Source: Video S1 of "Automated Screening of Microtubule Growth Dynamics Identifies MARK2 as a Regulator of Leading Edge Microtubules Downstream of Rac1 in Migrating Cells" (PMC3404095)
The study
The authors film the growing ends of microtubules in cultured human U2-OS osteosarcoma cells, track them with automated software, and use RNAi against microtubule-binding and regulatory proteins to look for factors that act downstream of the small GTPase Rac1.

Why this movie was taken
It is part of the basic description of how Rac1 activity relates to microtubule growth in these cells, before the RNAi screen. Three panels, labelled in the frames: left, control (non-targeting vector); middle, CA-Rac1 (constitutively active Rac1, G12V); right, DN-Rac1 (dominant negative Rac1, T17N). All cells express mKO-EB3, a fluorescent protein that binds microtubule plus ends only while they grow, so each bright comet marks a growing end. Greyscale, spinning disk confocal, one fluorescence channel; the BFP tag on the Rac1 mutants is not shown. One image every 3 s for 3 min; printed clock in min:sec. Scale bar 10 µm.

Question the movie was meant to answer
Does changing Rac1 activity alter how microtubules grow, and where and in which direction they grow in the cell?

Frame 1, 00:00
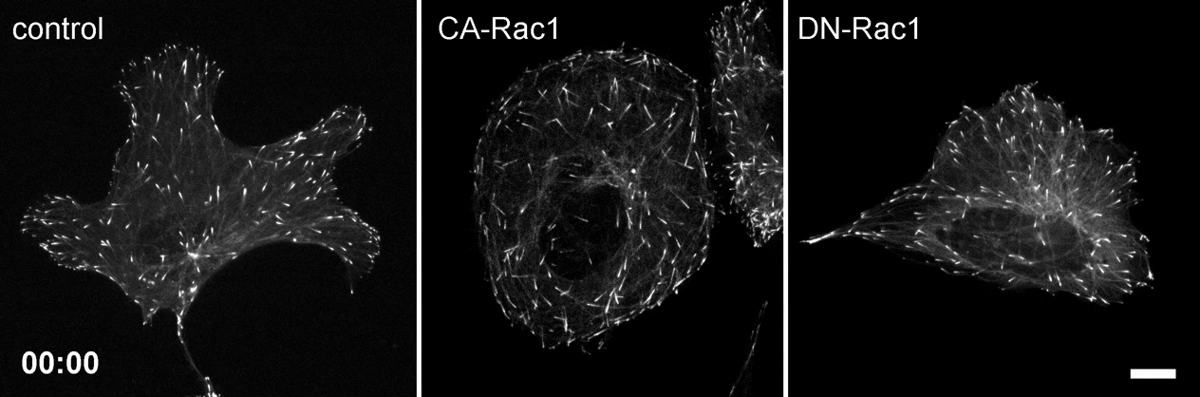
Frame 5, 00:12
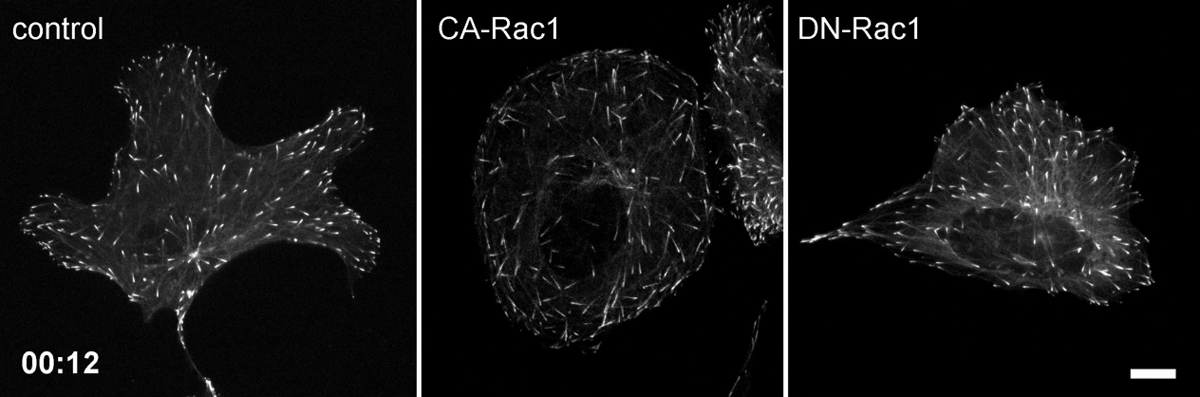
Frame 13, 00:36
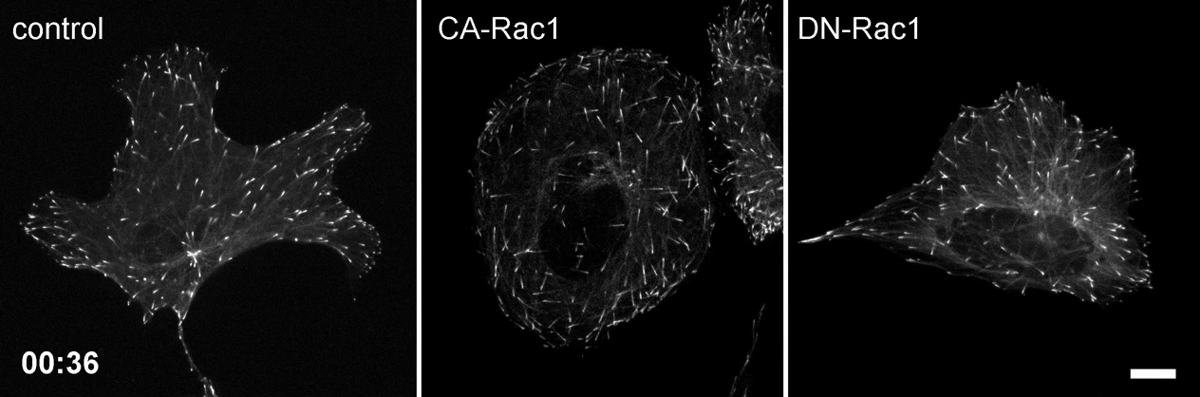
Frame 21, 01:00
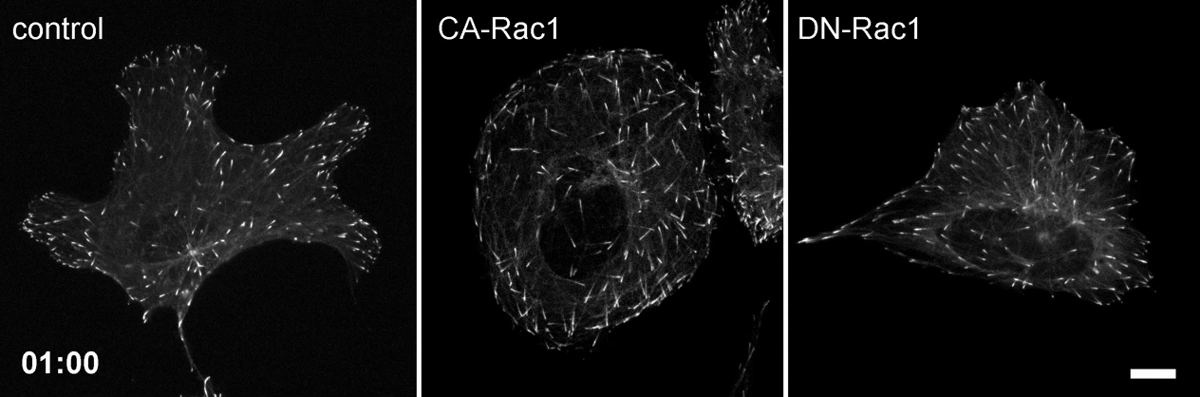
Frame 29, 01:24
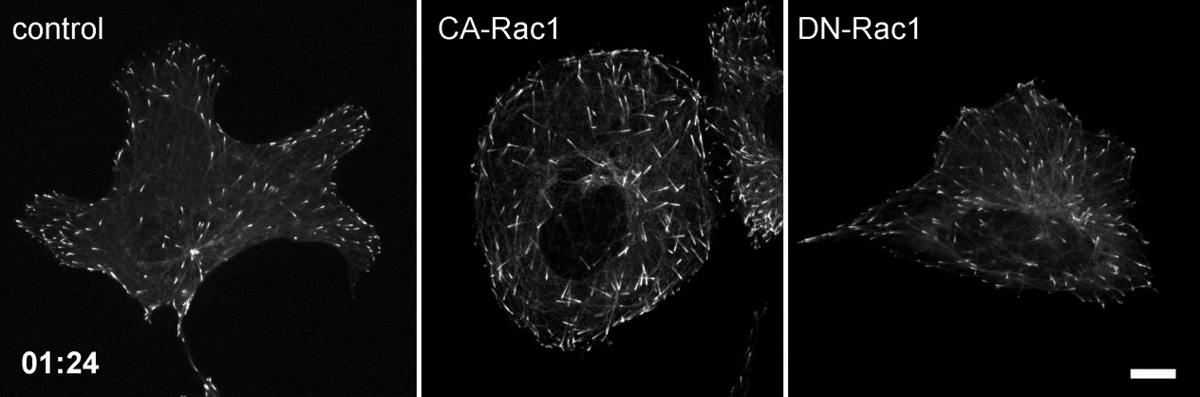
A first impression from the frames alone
The longest EB3 comets sit on the slowest-growing ends. The CA-Rac1 cell has comets of about 1.5 µm on ends growing at about 15-16 µm/min. The other two cells have comets of about 1.1-1.25 µm on ends growing at 20-23 µm/min. Comet length is normally set by growth rate multiplied by cap lifetime, so this reversal implies that EB sites last longer per unit of growth (roughly 6 s of growth per comet length against about 3 s). Inference: slower nucleotide maturation at the cap, altered tip factors, more EB3 per end, or a flatter cell that shows whole comets in focus. Active Rac1 might therefore change cap chemistry as well as dynamics.

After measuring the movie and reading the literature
Active-Rac1 cell keeps EB3 on microtubules longer
In the one cell filmed with permanently active Rac1 alone, growing microtubule ends move more slowly yet carry longer EB3 tails, because each stretch of new microtubule holds EB3 about three times longer (5.6 s against 1.8 s) than in the three other cells of the same movie; but wound-edge cells without active-Rac1 reach 3 to 4.5 s, so Rac1 is not shown to be the cause.

EB3 binds newly added microtubule and leaves as that stretch matures, so a comet's tail should equal growth speed times the lifetime of its binding sites. Two points limit what follows. Only one cell with CA-Rac1 alone is available, and cells without CA-Rac1 in another movie also have long lifetimes.

What is seen is firm. In Video S1, in 1 of 1 CA-Rac1 cell, the decay length is 1.44 um at 15.3 um/min; in 3 of 3 other cells it is 0.61-0.67 um at 20-23 um/min. Site lifetime is therefore about 5.6 s against 1.8 s. Watching a fixed point after a tip passes, which needs no speed, gives 5.7 against 1.9-2.0 s. Synthetic movies return the lifetimes put in. The neighbour shares the frames, exposure, contrast and temperature, has equally bright comets and similar mean intensity, and still has 1.8 s. The difference holds at matched speed, through time, for dim and bright comets and across the cell, and changed contrast does not remove it. Within the CA-Rac1 cell faster ends still carry longer tails: the rule holds inside the cell, with a different constant. A cruder track-free 1/e length does not separate it from DN-Rac1.

The cause is untested. In Video S2, 2 of 2 cells with CA-Rac1 plus MARK2 treatments have 3.2-3.4 s against 2.3 s, a gap small enough for display contrast to matter, and track-free lengths do not show it. In Video S3, 3 of 3 well-sampled control regions without CA-Rac1 have 3.1-4.1 s, and 3.2-4.5 s at matched pixel size. Long lifetime is thus not specific to CA-Rac1; only the size, 5.6 s, is unmatched. Cell-to-cell variation is the leading rival. Slower nucleotide maturation is a natural reading, with an in vitro precedent, but was not measured.

The paper's figures, all viewed, and the text passages read report slower growth with CA-Rac1 but no comet length. Nearest is VEGF lengthening EB1 comets while slowing growth; cap size at matched speed also changes through the cell cycle, and about 2 s is published for EB3 in ordinary cells. What is left as new is a threefold difference in site lifetime between interphase cells of one line, at odds with a fixed interphase relation. The deciding test is decay length against speed in many BFP-scored cells, or before and after acute Rac1 activation in one cell.

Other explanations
1. Cell-to-cell or session variation unrelated to Rac1 (about 55%). FOR: 1.4 to 4.5 s among cells without CA-Rac1; cells in one panel differ nearly twofold (1.4 v 2.7 s); one cell per condition. AGAINST: 5.6 s lies above that range, and session cannot explain the neighbour.
2. More mKO-EB3 (under 10%). AGAINST: comet peak and mean intensity match the neighbour at the same exposure; tau does not depend on comet brightness; low expressers were sorted. Endogenous EB1 unknown.
3. Flatter cell, tilt, focus (under 5%). AGAINST: equal tau in centre, edge and over the nucleus; flat control lamella 1.85 s; tilt shortens length and speed together.
4. Contrast, saturation, bleaching, scale (under 3% for Video S1). AGAINST: gamma and black-level tests, same-panel neighbour, equal front blur, almost no saturation, constant tau while DN fades. For the smaller Video S2 gap, contrast remains possible.
5. Mislinked tracks (under 3%). AGAINST: synthetic recovery, kymographs, fixed-point decay.
6. Retrograde flow hiding faster growth (under 3%): tau of 1.8 s would need about 48 um/min of true growth (calculation).
7. Cell cycle: known effect is shorter comets in mitosis; the cell looks interphase. Unlikely.
8. Neighbour also CA-Rac1 positive: untested since BFP is not shown; its non-circular shape argues against.

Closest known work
NEAREST: PMC3672205 (passages opened): VEGF in HUVECs lowers growth rate from 11.3 to 8.4 um/min and lengthens EB1 comets from 2.17 to 3.03 um. Same: longer comets on slower ends. Differs: VEGF not Rac1, comet length by immunofluorescence, no decay fit or site lifetime, lattice EB1 in nearly 20% of cells.
PMC13322201 (passages opened): EB1 decay length at matched growth rate changes by cell-cycle stage; it cites a fixed relation in interphase. Same analysis; differs: mitosis, shorter caps, no Rac1.
PMC8606533 (passages opened): EB3 decoration time about 2 s in cultured cells, as in the control here.
PMC7018511 (passages opened): slow-GTPase tubulin gives fourfold longer EB3 site lifetime at comparable speed in vitro.
PMC4154291 (abstract only): KLP10A loss slows EB1 turnover without changing growth rate.
LEFT AS NEW: a measured, roughly threefold difference in EB3 site lifetime at matched speed between interphase cells of one line, in one case between two cells in the same frames. Nothing on Rac1 and EB comet length was found in searches 19, 21, 25, 27, 34.

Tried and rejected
Rejected as explanations in Video S1: saturation, bleaching, brightness, focus/region, tracking error, contrast, scale. Rejected as an escape for the wound-cell counterexample: pixel size or resampling of Video S3; at matched pixel size with equal front blur (0.22-0.25 um) the long lifetimes remain. Withdrawn: the claim that the wound front stands out as a sign of natural Rac1. A round corner cell in Video S2 (MARK2 RNAi panel) gave only 8 tracks and cannot be judged. Track-free lengths fail for Video S2: the CA-Rac1 + MARK2 RNAi cell (0.7 um) is not longer than MARK2 RNAi alone (0.9 um), and the rescue cell is equal (0.9 um); its lifetime gap comes only from the tracked and fixed-point fits (3.38 and 3.78 v 2.57 s). One first attempt at the display test returned nothing and was rerun. Video S4 is phase contrast and was not opened.

